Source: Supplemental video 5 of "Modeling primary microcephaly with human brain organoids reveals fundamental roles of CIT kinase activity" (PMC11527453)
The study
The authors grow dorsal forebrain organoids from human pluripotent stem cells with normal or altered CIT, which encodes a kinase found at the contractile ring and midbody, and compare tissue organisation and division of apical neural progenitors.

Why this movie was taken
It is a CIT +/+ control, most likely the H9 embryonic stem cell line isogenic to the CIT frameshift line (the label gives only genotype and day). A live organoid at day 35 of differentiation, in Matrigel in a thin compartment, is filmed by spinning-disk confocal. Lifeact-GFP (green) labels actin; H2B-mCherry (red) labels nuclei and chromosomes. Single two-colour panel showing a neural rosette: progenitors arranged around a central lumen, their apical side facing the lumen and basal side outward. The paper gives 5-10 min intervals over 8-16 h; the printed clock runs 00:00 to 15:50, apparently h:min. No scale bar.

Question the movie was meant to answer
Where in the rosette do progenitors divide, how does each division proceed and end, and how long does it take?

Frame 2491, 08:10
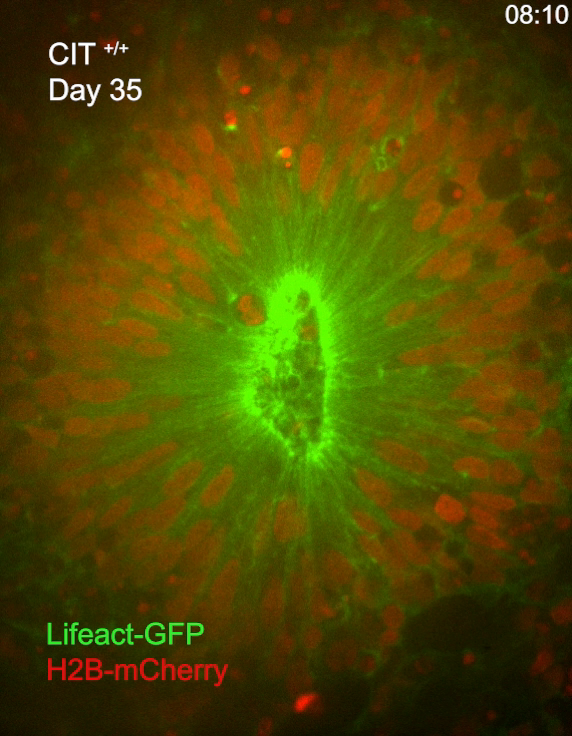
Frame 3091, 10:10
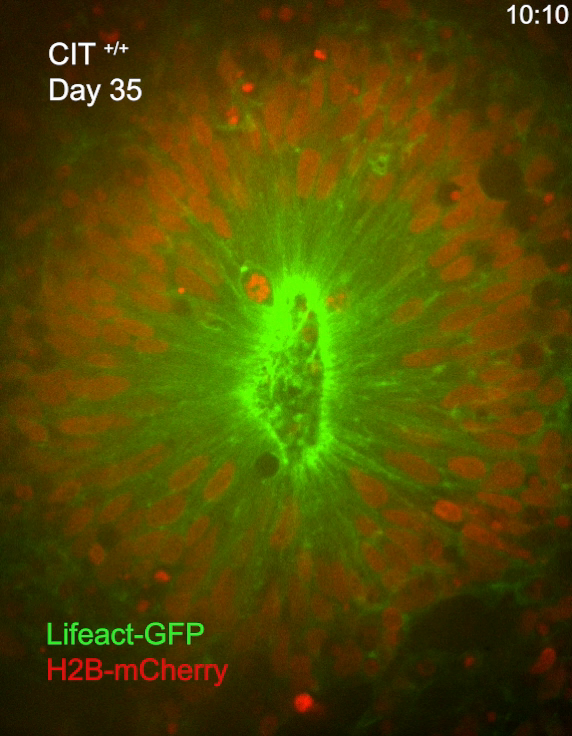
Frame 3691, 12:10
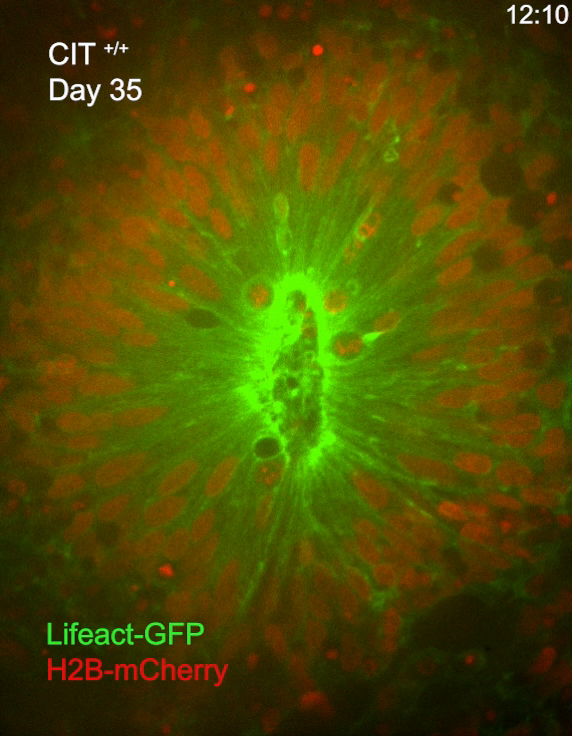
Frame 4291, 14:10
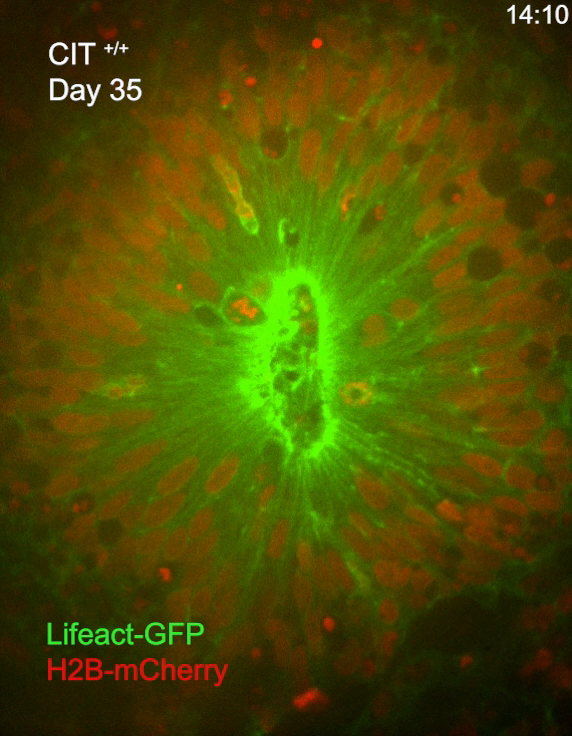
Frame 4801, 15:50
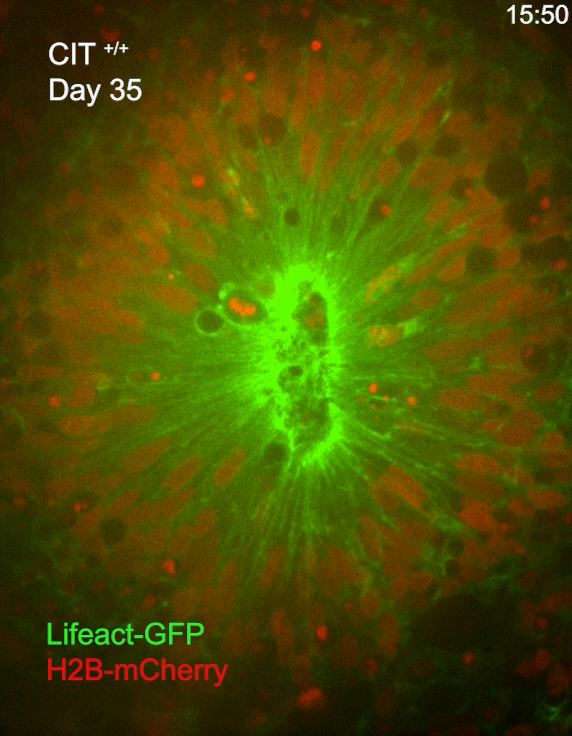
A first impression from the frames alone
Actin coats appear and disappear around vacuole-like bodies, out of step with one another. Seen: the body beside the tip is dark and weakly rimmed at 10:10-12:40, rimmed at 13:40-14:00, weak at 14:10, strongly coated and rounder at 15:00, almost bare at 15:30 and rimmed again at 15:50. The body at the other end is bare at 09:00-10:10, has a bright rim at 12:10-13:40 and is nearly bare at 14:00-14:30. A pair beyond the tip shows bright rings at 13:40-14:00 that open and fade by 15:00. Because they change at different times, a uniform brightness change cannot explain them. Established: actin coats form transiently on some phagosomes and macropinosomes, and the cortex of large blebs also reassembles actin. Inference: these may be repeated actin flashes on engulfed corpses or vacuoles, or large blebs cycling. The notes record only a gained Lifeact rim, not its on-off behaviour.

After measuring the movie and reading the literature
Actin shells flash around two vacuole-like bodies
In a living human brain organoid, shells of actin switched on and off more than once around two dark, vacuole-like bodies, at different times, while five similar bodies nearby showed no such flash.

What these bodies are is untested: no membrane, lysosome or single-cell marker, and no z-stack. The claim kept is narrow: actin coats turned on and off repeatedly around 2 of 7 tracked dark bodies in this control rosette.

The movie holds 96 time points at 10 min. Body A, beside the tip mitosis, is nearly bare to 13:30, coated at 13:40-14:00, strongly coated at 14:50-15:00, bare at 15:20-15:40 and coated at 15:50. Body B, at the other end of the lumen, has a brief coat at 09:10, which the first reader missed, and a long one at about 12:00-13:40. A second metric confirms A's three bouts and B's first, but misses B's long one beside the bright lumen. The rims do not correlate. The pair beyond the tip opens and fades as described, by eye. Five other dark bodies never flashed above the strict null.

Focus is the main artefact. Blur enough to erase A's rim would more than halve chromosome detail in the adjacent mitotic cell; the real frames keep it. B's 09:10 flash ends with darkness and nearby detail unchanged. B does leave best focus at 14:00-14:10, but is dark and uncoated again by 14:30. A cap leaving the plane is still possible.

The best account, about 55%, is transient actin assembly on vacuole-like compartments. A appears to form from a round hole joining an actin-lined slit, its crescents shift round the edge, and it has no condensed chromatin. So engulfed corpses are not shown. Extracellular pockets are a serious rival; for the pair beyond the tip, blebs of a dying neighbour lead. B's long coat coincides with an adjacent mitosis; its 09:10 coat does not, and A cycles while its mitotic neighbour stays. A hint that A moves away from its crescent did not hold for next-step movement in two other bodies.

One body in the frameshift movie flashes twice, at 01:20 and 02:40-03:20. Videos 3 and 4 give no clear case. No genotype comparison is possible.

The paper does not mention these coats in text, nor did I see them in Figs 4-6 or S6. The nearest known result is repeated actin flashing on phagosomes in macrophages; giant vacuoles in acinar cells also carry partial coats. What is left as new is the setting: neural rosettes and unidentified bodies. I judge it a real but modest new case of a known kind.

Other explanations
1. Extracellular pocket between neighbouring cortices, about 20%. For: A includes an elongated actin-lined slit and touches a mitotic cell. Against: round shape, rim on 0.83 of the outline at 15:50.
2. Bleb or dying-cell cortex cycling, about 15% for A and B, but leading for C, which lies beside a fragmenting bright cell with small rings. Against for A and B: they do not retract and last 5 h or more.
3. Neighbouring mitotic cell's cortex or pressure, about 5% overall but open for B's long bout, which begins with a mitotic cell's arrival at 11:50 and fades after its division at about 13:20. Against: B's 09:10 flash has no mitotic neighbour in view; A cycles while its mitotic neighbour stays from 13:00.
4. Constant rim crossing the focal plane, about 5%. Against: checks. For: B does dim at 14:10, and a partial cap could leave the plane; only the z-stack can settle it.

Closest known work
Nearest: PMC2920849 (opened): repeated, wave-like actin flashes, also with Lifeact, on Cryptococcus phagosomes in macrophages, Arp2/3 dependent, median three in 18 h; it cites flashes on Listeria phagosomes in epithelial cells and on bead phagosomes (those papers not opened). Same: repeated, asymmetric, transient coats. Differs: macrophages and a known particle; beads rarely, dextran never flashed.
PMC6023832 (opened): complete or fenestrated Lifeact coats on about 28% of giant endocytic vacuoles in pancreatic acinar cells. Same: large vacuoles, only some coated (here 2 of 7). Differs: no repeated on-off cycle in the passages read.
PMC13522565 (opened): embryonic epithelium engulfs apoptotic cells with actin-rich cups; no repeated flashes in the passages read.
Abstract only: PMC11542918 (giant vacuoles by a macropinocytosis-like process), PMC8590015 (actin on new macropinosomes).
Left as new: the setting, human neural rosettes, with unidentified bodies. No search hit covered it; only openly licensed papers were searchable.

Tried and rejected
Whole-plane defocus: rejected for A and B's 09:10 flash; not for B's dimming at 14:10. Drift and uniform brightness change: rejected. Mitotic neighbour as sole driver: rejected for A, open for B's long bout. Flashing as a general property of the dark bodies: rejected, 5 of 7 did not. Actin-driven movement as a rule: not supported. Tracking a peripheral hole as control failed; random points and the census replaced it. The a check rim series for B beside the lumen and for the video 6 body were badly segmented and set aside.

